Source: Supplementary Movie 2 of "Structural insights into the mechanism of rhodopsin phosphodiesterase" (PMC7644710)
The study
The authors examine the structure and function of Rh-PDE, a light-sensitive enzyme from the choanoflagellate Salpingoeca rosetta. It has a membrane rhodopsin domain joined by a 76-residue linker to a phosphodiesterase domain, which hydrolyses cAMP and cGMP. They use crystallography, mutants, modelling and high-speed atomic force microscopy (HS-AFM).

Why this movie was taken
To view the whole protein, which could not be crystallised. Purified full-length Rh-PDE (no cells, no fluorescent marker) was placed on mica and scanned in tapping mode in buffer at room temperature. The text ties Movies 1-3 to protein reconstituted in a lipid bilayer, but the methods also describe detergent-solubilised protein; which sample this is, and whether it was illuminated, is not stated. Colour is surface height, by AFM convention brighter being taller. Images were background-subtracted and Gaussian-filtered. Single panel, 108 frames, about 0.1 s apart, printed clock 0 to 10.7 s. Scale bar 5 nm.

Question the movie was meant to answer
What shape does full-length Rh-PDE have, how are its parts arranged, and do they change over time?

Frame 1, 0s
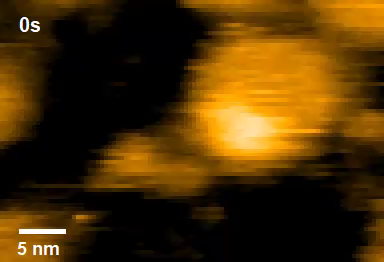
Rh-PDE is a light-controlled enzyme: a retinal-binding rhodopsin sits in the membrane, and a 76-residue linker joins it to a cytoplasmic phosphodiesterase (PDE) domain that hydrolyses cAMP and cGMP. Crystal structures from this study show an extra N-terminal helix, TM0, giving eight transmembrane helices, and the protein is thought to work as a dimer. Photon absorption isomerises retinal, and the resulting helix movements are presumably passed through the linker to the catalytic domains. How the linker holds and couples the two ends is the missing piece, so the movie probes the shape and mobility of the whole protein.

At the start, the probable Rh-PDE particle is extended and unequal. A broad body, about 13-16 nm across, carries an off-centre peak and connects through lower material to a flatter, elongated body about 13 nm long, perhaps with two lobes. The broad body could be the rhodopsin dimer with surrounding lipid or detergent, and the smaller one the paired PDE domains lying on the mica, but height alone cannot assign them; the reverse, or two neighbouring particles, remains possible. Tip broadening inflates these widths. One frame shows neither motion nor activity, and no photoactivation can be inferred.

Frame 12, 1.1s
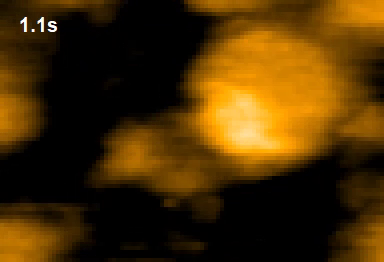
Rh-PDE holds its overall arrangement for this first second: the broad body and the flatter one keep their places and orientation. The flatter body now resolves repeatedly into a taller and a lower lobe, about 5-6 nm apart, which strengthens the earlier two-lobe reading. Two PDE domains side by side would fit, but lobes of another adsorbed molecule would too. By 0.9-1.0 s the lower, inner lobe sits about 1 nm farther from the broad body, and a shallow pocket opens between the two bodies with low material around it. Surrounding particles stay put, so constant spacing does not prove a linker joins the two bodies.

The less settled part is the tall region on the broad body. It alternates between a compact peak, two maxima and a ridge, ending as a ridge some 7-8 nm long on the side facing the flatter body. Because it switches back and forth, I read this as small thermal rocking or tip-protein contact, not a stepwise conformational change. The broad, lower area beside it could be lipid or detergent, with the ridge being protein protruding from it. Linker motions faster than a 0.1 s scan would be blurred out.

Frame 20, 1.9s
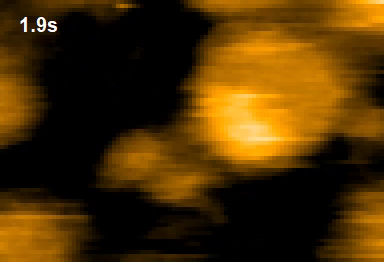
Rh-PDE keeps its two-part architecture through this interval, with no lasting change. The flatter body still shows two lobes at about the same spacing, but they shift in relative height and separation: the outer one is taller and set apart by a clear groove around 1.4 s, then the two nearly merge at 1.8 s and are almost level at 1.9 s. If they are paired PDE domains, they are probably tilting slightly on the mica while staying associated. The difference in height noted earlier is therefore not a fixed feature of the pair.

The pocket between the lobes and the broad body recurs in most scans from 1.2 to 1.6 s, ringed by low material, and fills around 1.7 s. Two linkers bordering a gap would look like this, but so would blurred edges of two nearby bodies, and no discrete linker is resolved.

The tall ridge changes shape from scan to scan but always stays on the side of the broad body facing the lobes, so whatever protrudes there appears anchored rather than diffusing around the body.

Streaks along the scan lines in the last two frames also cross neighbouring particles, so the rougher outlines there probably reflect unstable tip contact rather than loosening of the protein.

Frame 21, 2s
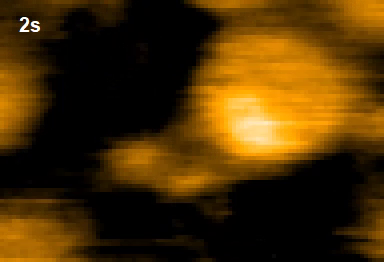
Rh-PDE holds the same extended, two-part arrangement across this single scan, and I see no conformational step. The tall region on the broad body draws in from a curved ridge to a more compact peak, still on the side facing the lobes. That is the same back-and-forth seen in the first second, so it fits small thermal rocking of an anchored protrusion, or tip contact, better than a switch between states.

The two lobes of the flatter body remain side by side and are again told apart by a shallow dip, so their near-merging at 1.8 s was transient. If they are the paired PDE domains, the pair has neither come apart nor collapsed onto the broad body. The lower edge of the broad body shifts slightly, but the edge of a neighbouring particle changes too, so I would not read this as protein or lipid rearranging.

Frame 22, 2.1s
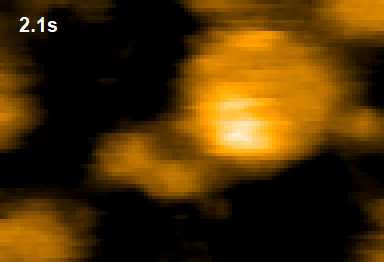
Rh-PDE keeps its two-part form through this scan while its lobe pair closes up. The broad body, its peak and the neighbouring particle on the far side all shift about 1.5 nm the same way, so this is drift of the sample under the tip, not the protein moving on the mica. With that removed, the two bodies stay in register, but the lobes draw together from nearly 6 nm to a little over 4 nm and run into one oblique body with two level maxima. If they are the PDE pair, this fits domains that rock closer together without fusing or leaving the broad body.

The tall protrusion resolves into a lower-lying and a taller maximum, still on the side facing the lobes, within the range it has already shown. A small raised patch appears on the opposite rim of the broad body. It could be a mobile bit of protein, lipid or detergent, or tip noise; unless it persists, I would not count it as a structural change.

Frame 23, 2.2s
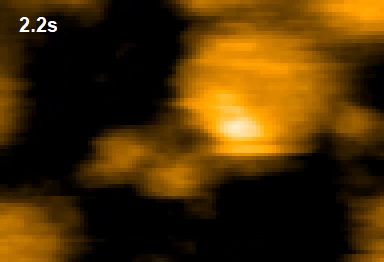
Rh-PDE stays in the same two-part arrangement over this scan, with its parts fluctuating rather than switching state. The protrusion on the broad body gathers into one compact peak, and its second maximum sinks to a shoulder on the same side, facing the lobes. This repeats the earlier alternation and fits thermal rocking of an anchored domain, or variable tip contact.

The two lobes are more clearly divided again, at roughly 5-6 nm, and the inner one is now slightly the taller, reversing the usual order. If they are the PDE pair, the domains are probably tilting against each other while staying associated. The pocket between the lobes and the broad body, closed in the last scan, reopens with faint material still bordering it. A flexible linker sampling different positions could do this, but one scan cannot separate that from tip noise.

The raised patch on the opposite rim is weaker and joined by other streaks, so it still does not qualify as a stable structural feature.

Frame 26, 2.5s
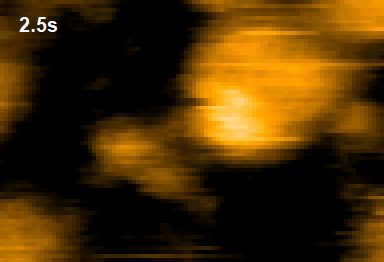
Rh-PDE keeps its two-part form, but the lobe pair of the flatter body first closes and then reverses its height balance. The inner lobe stays the taller at 2.3 s, when the lobes sit about 6.5 nm apart with a groove between them, and at 2.4 s, when they draw to roughly 4.5 nm and run together. By 2.5 s it has dropped and the outer lobe is clearly the taller. This repeats the closing at 1.8 and 2.1 s, so if they are the PDE pair, the domains probably rock between looser and closer packing without dissociating. Nothing here links that motion to catalysis, and streaks in the last scan may exaggerate the drop.

The pocket between the lobes and the broad body is deep at 2.3 s, with low material bordering it on both sides, then fills at 2.4 s and is barely open at 2.5 s. The two linkers of a dimer could border it, but tip broadening could fill so narrow a gap.

The protrusion lengthens back into a ridge, still facing the lobes. Its lower, ragged top at 2.5 s coincides with scan-line streaks, so I would not read it as a conformational change.

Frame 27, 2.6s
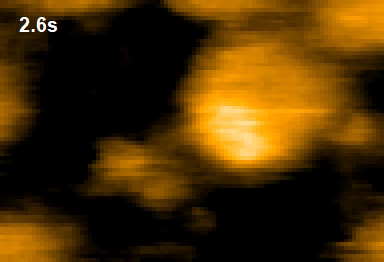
Rh-PDE keeps its two-part conformation through this scan. The broad body, both lobes and most neighbouring particles shift together by roughly 1.5 nm, so this is again mainly sample drift, and the two bodies hold their spacing.

The protrusion regains a tall, oblique ridge with two weak maxima, still facing the lobes, as most of the scan-line streaks over the broad body clear. That supports reading its ragged top at 2.5 s as unstable tip contact, not partial collapse of a domain.

The two lobes stay distinct at about 4 nm, near the close end of their range, with the outer one still clearly the taller. That the height difference outlasts the streaks suggests it is mostly real, so if they are the PDE pair, it remains associated but tilted. Low material again spans the gap to the broad body, where a linker could lie, but no strand is resolved.

A small, low spot beyond the inner lobe, faint in the last scan, is now rounder and more separate. It keeps about the same distance from the lobe, so I would not call it a detaching domain; a stray adsorbed fragment, lipid or detergent is possible.

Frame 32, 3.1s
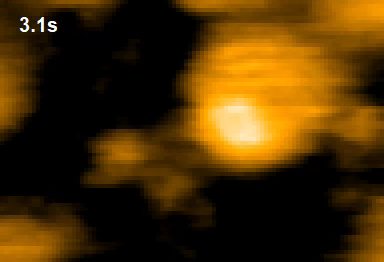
Rh-PDE keeps its two-part form over this half second, while the two lobes of the flatter body go through another cycle of closing and reopening. The inner lobe sinks relative to the outer one at 2.7 s, both run together into one elongated body at 2.8 s, and from 2.9 s they separate again, ending about 6 nm apart with the outer lobe taller. That is the wide end of the range already seen, so if they are the PDE pair, the domains probably rock on the mica as a loosely packed but associated dimer. The merging lasts about one scan, and variable tip contact could contribute.

The protrusion passes through triangular and stepped outlines before gathering into a tall, compact oval at 3.1 s, still facing the lobes; one scan does not make this a new state.

The small spot beyond the inner lobe smears and now borders that lobe through faint material, so its separateness at 2.6 s was transient. It may be loosely held material rather than an independent fragment.

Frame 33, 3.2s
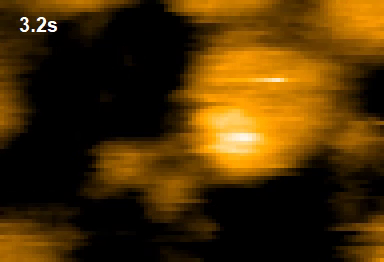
Rh-PDE stays in its two-part conformation, and the tall compact oval of 3.1 s does not last. The protrusion splits again into a lower and a taller part, still on the side of the broad body facing the lobes, so the oval was one more fluctuation of an anchored region, not a new state. Most of the field moves about 1 nm together, which is drift.

The two lobes stay distinct at roughly 5-6 nm and become nearly level as the outer one loses height. If they are the PDE pair, it probably rocks without dissociating. The pocket between the lobes and the broad body is now the clearest so far, with low material along both sides. Its recurrence is compatible with two linkers bordering a gap, but no strand is resolved.

The sharp spike across the broad body occupies essentially one scan line, so it is most likely a tip-contact glitch; a loose segment briefly caught by the tip cannot be excluded.

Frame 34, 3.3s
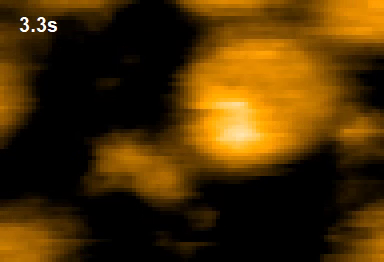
Rh-PDE keeps its two-part form, and the two lobes of the flatter body close up again. Apart from about 1 nm of drift shared with the broad body, the inner lobe moves toward the outer one, so their spacing falls from 5-6 nm to about 4 nm and they join into one oblique body with two weak maxima. If they are the PDE pair, this is probably the close end of the same rocking, with the domains staying associated.

The pocket beside the broad body fills with low material as the inner lobe moves. Its opening may therefore depend partly on lobe position and tip broadening, which weakens it as evidence for two linkers.

The protrusion loses its sharp top and becomes two maxima joined by a high ridge, still anchored near the lobes. The one-line spike is gone, supporting a tip glitch. The small spot beyond the inner lobe is separate again but moves only with the drift, so nothing has detached.

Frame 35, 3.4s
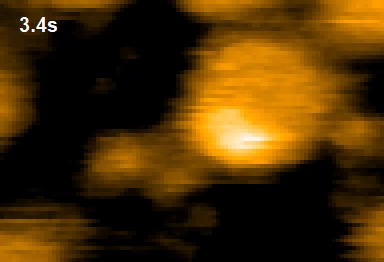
Rh-PDE reopens its lobe pair within one scan, while the two-part form holds. The inner lobe moves about 1.5 nm away from the nearly stationary outer lobe, toward the edge of the broad body, and becomes lower. Their spacing widens from about 4 nm to just under 6 nm, well within the range already seen. If they are the PDE pair, one domain is probably tilting or sliding on the mica while the other stays better anchored.

Low material still fills the space between the lobes and the broad body, although the lobes are now apart. Lobe spacing alone therefore does not set whether the pocket opens; a mobile linker could contribute, but none is resolved.

The protrusion becomes a taller, oblique ridge, still facing the lobes. Its sharpest crest spans only about one scan line, and streaks cross the broad body and a neighbouring particle, so tip contact may exaggerate that height. No lasting switch is evident.

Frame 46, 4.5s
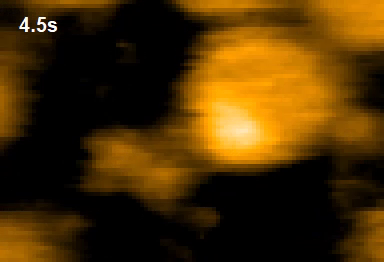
Rh-PDE keeps its two-part form for another second, while its lobe pair changes outline and height balance. From 3.5 s a notch cuts into the pair on the side away from the broad body, between the inner lobe and a low limb splayed from the outer one. It is deepest, about 1.5 nm, between 3.8 and 4.1 s and has closed by 4.4 s, so the outer domain may have tilted and then righted itself.

The lobes stay about 5.5-6 nm apart at first. The outer one is taller at 3.8 s, the two are nearly level at 4 s, and the outer is clearly the taller again at 4.2 s. The inner lobe then rises to match or slightly exceed it at 4.3-4.5 s, as the two draw in to about 5 nm and join into one oblique body. If they are the PDE pair, it probably see-saws on the mica while staying associated. No catalytic step can be inferred.

The protrusion alternates between two maxima and a compact, tapering peak, always facing the lobes. Its recurrent pairing could reflect two subunits of a dimer, but one uneven domain would look similar. The one-line crest of 3.4 s is gone, which supports tip contact. The pocket beside the broad body opens at 3.5-3.6 s and is then mostly filled with low material, leaving no resolved linker.

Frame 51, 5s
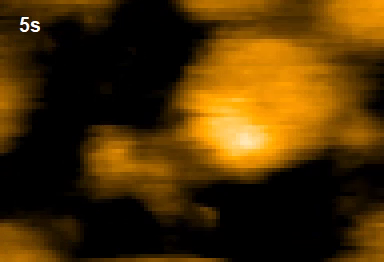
Rh-PDE keeps its two-part form, and the lobe pair tips back the other way: the outer lobe is again clearly the taller by 5 s, so the near-level balance around 4.3-4.5 s was temporary. The return is not smooth. The outer lobe stands out at 4.6 s, the two are nearly level and partly merged at 4.7-4.8 s, then the outer one rises again while the inner one becomes a lower extension from its side. Their centres stay within the earlier range of spacing. If they are the PDE pair, this reversibility favours associated domains rocking on the mica over a stepwise rearrangement, although changing tip contact could add to the height differences.

The protrusion shows two unequal maxima, then becomes a broader ridge, still anchored on the side facing the lobes. Streaks at 5 s make its rougher outline unreliable. Low material continues to bridge the two bodies, leaving the linker's path unresolved; the small spot beyond the inner lobe sometimes touches it but does not move away.

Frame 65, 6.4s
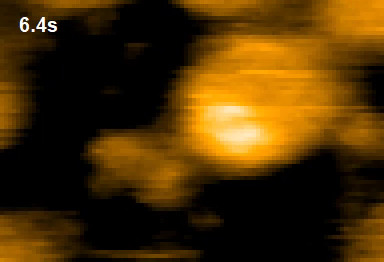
Rh-PDE keeps its two-part form, while the lobe pair compacts and then reopens. At 5.2 s the lobes merge into a short, flat body whose far edge ends abruptly along the scan direction, so the inner lobe may have moved partway through that scan, or the tip briefly lost it. It is distinct again from 5.3-5.5 s and partly merges at 5.7 s. The outer lobe is the taller through most of 5.6-6.3 s, until the inner one draws level or slightly above it at 6.4 s, about 5 nm away. If they are the PDE pair, this is probably more reversible rocking of associated domains.

At 5.9-6.0 s the notch of 3.5-4.2 s returns on the side away from the broad body, now up to 2 nm or more deep, between the inner lobe and the outer one's low limb. It is shallower at 6.2 s and only slight at 6.4 s. Its return in the same place suggests the outer domain revisits a tilted position, though tip contact could vary its depth.

The protrusion varies between ridge and compact peak, ending as two maxima only 2-3 nm apart, split along the scan lines. That split is too weak to assign to two subunits. Low material still bridges the bodies.

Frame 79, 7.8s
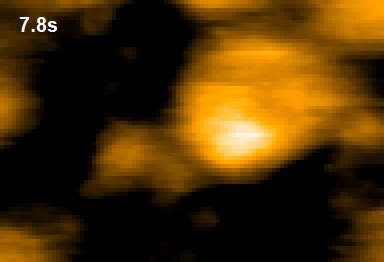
Rh-PDE keeps its two-part form, while the lobe pair first leans toward the inner lobe and then tips back toward the outer. The lobes are about level at 6.6 s, and the inner one is the taller at 6.7 s and again at 6.9-7.0 s, reaching away from the broad body at 6.9 s. By 7.1 s the outer lobe leads again. The pair arches around only a shallow notch at 7.0 s, which closes at 7.1 s, reopens to about 1.5 nm at 7.3 s and is shallow again by 7.8 s, so it looks like one position in a reversible fluctuation. By 7.8 s the outer lobe is compact and clearly taller, and the inner one is a low shoulder against the broad body, about 5 nm away. If they are the PDE pair, the domains probably tilt in turn while staying associated.

The outer lobe's low limb persists as a pointed extension, perhaps a loop or part of the linker, or residual lipid or detergent.

The protrusion's two maxima merge into a ridge, then a compact peak, still facing the lobes. The one-line spike at 6.9 s is probably tip contact.

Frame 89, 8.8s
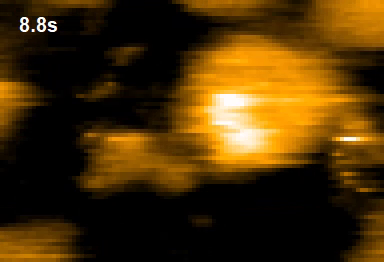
Rh-PDE keeps its two-part form, and the lobe pair passes again through positions it has already visited. The outer lobe's compact prominence at 7.8 s fades. The pair is flat and cut off along a scan line at 8.1 s, as at 5.2 s, so it probably moved mid-scan or the tip briefly lost it. At 8.3 s the outer lobe is tall again with the inner one close beside it, about 4 nm away; one scan later the outer has sunk and the inner is slightly the taller. From 8.4 to 8.8 s the pair stays arched around a notch about 1 nm deep, with the outer lobe's low limb splayed away from the inner lobe. This recurrence supports reversible tilting of associated domains, if they are the PDE pair.

The protrusion stretches from a compact peak into an oblique ridge, then divides into two maxima about 3.5-4 nm apart by 8.8 s, still facing the lobes. Two subunits could give this, but its jagged outline, the bright one-line spike on a neighbouring particle and streaks over bare mica all point to unstable tip contact, so I would not read the extra height or the split as a switch. The linker remains unresolved within the low bridging material.

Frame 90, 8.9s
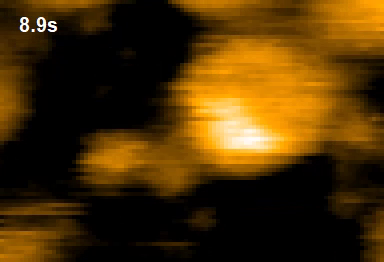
Rh-PDE keeps its two-part form, and the lobe pair leaves the arched position within one scan. The outer lobe draws its low limb in and becomes a compact, taller oval, while the inner lobe stays a low shoulder beside the broad body, a little over 6 nm away, and the notch becomes shallow. This resembles the outline at 7.8 s, with the lobes wider apart. If they are the PDE pair, the outer domain has probably tilted back while staying associated. The limb's disappearance weakens my earlier reading of it as a lasting extension such as a loop or linker segment; it may simply be the edge of the tilted lobe.

The protrusion's two maxima rejoin as one oblique ridge, highest at the end farther from the outer lobe. The neighbouring particle's one-line spike disappears in the same scan, which supports unstable tip contact as part of the jagged split at 8.8 s. Low material still bridges the two bodies, with no linker resolved.

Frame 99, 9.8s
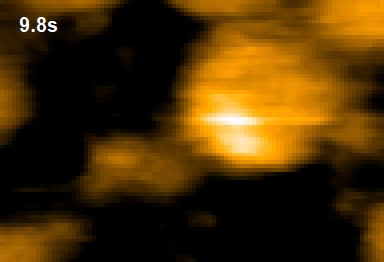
Rh-PDE keeps its two-part form, while the lobe pair again flattens and reopens. The outer lobe's compact prominence at 8.9 s subsides into a broader, lower shape. By 9.4 s the pair is almost level and cut off along a scan line, as at 5.2 and 8.1 s. The outer lobe stands out again at 9.5-9.6 s, and by 9.8 s the pair is a shallow arch. The inner lobe remains a low, broad shoulder against the broad body, and the lobes draw in from about 6 nm at 9.0-9.3 s to about 4 nm at 9.7-9.8 s.

The outer lobe's low limb returns at 9.5 and 9.8 s, in the same place. It could be a repeatedly exposed edge of a tilting domain or a flexible segment, so its disappearance at 8.9 s does not rule out the latter. If these are the PDE domains, they probably remain associated while rocking.

The protrusion stays an oblique, sometimes double-peaked ridge facing the lobes. Its bright crest at 9.8 s follows a single scan line across the broad body, so it is probably tip contact rather than a domain rising. No lasting switch is evident.

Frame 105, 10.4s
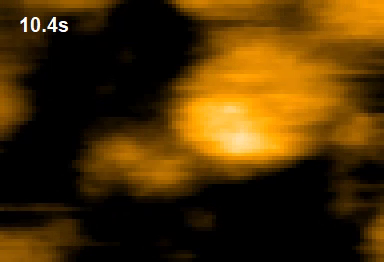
Rh-PDE keeps its two-part form, while the lobe pair see-saws back toward the inner lobe. The outer lobe stands taller at 9.9 s with the inner one barely distinct from it. By 10 s the pair opens into a low arch and the inner lobe is already the more prominent, as it remains at 10.1-10.2 s. After one flat, merged scan at 10.3 s it is again about level or slightly the taller, roughly 4 nm from the outer lobe across a shallow groove. Apart from one scan at 8.4 s it had been the lower since 7.1 s, but it also led at 2.2-2.4 and 6.7-7.0 s, so this is a position revisited. If these are the PDE domains, they probably tilt in turn while staying associated.

The outer lobe's low limb is faintly visible at 10.4 s, but the notch beside it is too slight to count as a clear return.

The protrusion's one-line crest is gone by 9.9 s, as expected for tip contact. Beneath it the oblique ridge persists, usually tallest at the end farther from the outer lobe, so this region looks anchored and uneven. Two subunits at different heights or one asymmetric domain would both fit. The linker stays unresolved in the low bridging material.

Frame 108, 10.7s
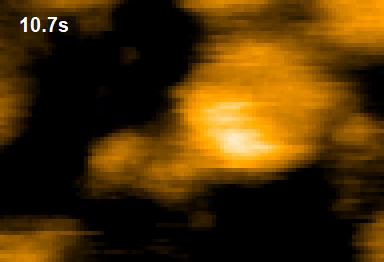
Rh-PDE ends the movie in the two-part form it started with, and its lobes finish wide apart and about equal in height. They separate from about 4 nm at 10.4 s to about 6 nm at 10.5 s, with the inner lobe still slightly the taller. The outer lobe is compact and about level with it by 10.6 s, its low limb still showing. At 10.7 s the outer lobe remains compact, while the inner one spreads into the flank of the broad body, so their heights can no longer be compared cleanly. If these are the PDE domains, they probably rock reversibly while staying associated.

The protrusion remains an oblique, unequal ridge facing the lobes; its sharp crest at 10.6 s lies along one scan line, so it is probably tip contact.

Over 10.7 s, the movie shows a persistent asymmetric layout with fluctuating parts. Beneath the scan-to-scan rocking lies one slower change: the inner lobe sat about 1.5-2 nm farther from the broad body between 1 and 3 s, with the pocket often open, and has since settled closer while low material fills the gap. It was also close at the start, so this looks like a slow excursion, not a switch. The movie does not resolve the linker, establish which body is which, or show a response to light.

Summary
Rh-PDE couples a retinal-binding membrane rhodopsin through a 76-residue linker to a PDE domain that hydrolyses cAMP and cGMP. It is thought to work as a dimer, with light-driven helix movements presumably passed to the catalytic domains.

Over 10.7 s, the probable single particle kept an extended, two-part layout: a broad body about 13-16 nm across, joined by low material to a flatter, two-lobed body. The broad body could be the rhodopsin dimer with lipid or detergent, and the lobes the paired PDE domains, but neither is proven.

The lobes stayed together while their spacing varied from about 4 to 6.5 nm (close at 2.1 and 3.3 s, wide at 2.3 and 10.5 s). Their height balance reversed repeatedly: the inner lobe led at 2.2-2.4, 6.7-7.0 and 10.0-10.2 s, the outer at 2.5, 5, 7.8 and 8.9 s. The tall protrusion alternated between peak and ridge, but its main summit stayed in one place, facing the lobes. These returns fit thermal rocking, with some tip-contact effects, rather than a switch. More slowly, a pocket between the two bodies opened often from 0.9 to 3.2 s, last clearly at 3.6 s, and then stayed mostly filled as the inner lobe settled 1.5-2 nm closer to the broad body.

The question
The movie answers it partly. Shape is the clearest part: the particle is extended and asymmetric, with the same two-part layout at 0, 2.2, 3.3, 7.8 and 10.7 s. Arrangement is only suggested. Two lobes beside a larger body (clearest at 2.2 s) fit paired PDE domains next to a rhodopsin dimer, but height cannot identify domains and no linker is resolved. Movie 1 of the study shows two particles with a similar layout, each a raised broad body with a flat companion about 9-10 nm from its summit, as here; in one, the companion's two lobes lie about 4.6 nm apart. That argues against chance neighbours. Movie 3 shows raised broad particles without a two-lobed companion, so the layout is not universal. Change over time is mainly reversible: the lobes are separate at 2.2 s, joined at 3.3 s, unequal at 7.8 s and apart again at 10.7 s. In other work the presumed light-activated state of Rh-PDE lasts about 4 s (PMC12004702), far longer than these exchanges, some of which take a single 0.1 s scan. With illumination unstated and no activity measured, the movie says nothing about light response or catalysis.

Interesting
1. The two lobes exchange height without separating. If they are PDE domains, the dimer may be loosely packed and able to tilt. The tip could also drive this, since scanning can disrupt even streptavidin-biotin binding (PMC7496922). Confidence is moderate for the motion, low for the cause. Test: compare PDE-domain crosslinks, inhibitor-bound protein and different tapping forces, analysing trace and retrace.

2. The protrusion stays off-centre, on the side of the broad body facing the lobes, and often shows two unequal maxima 2.5-3 nm apart in the same places. It could be rhodopsin rising from lipid, near where the linker leaves, or a PDE domain if the assignment is reversed. Confidence is high for position, low for identity. Test: tag each terminus with an antibody fragment, and image rhodopsin-only and TM0-deleted constructs.

3. The outer lobe's low limb and notch recur in the same region (3.8-4.1, 5.9-6.0, 7.3 and 8.4-8.8 s). This could be a flexible loop or linker segment, or just the edge of a tilted lobe. Confidence is low. Test: shorten the linker, and look for the limb in many particles scanned at different angles.

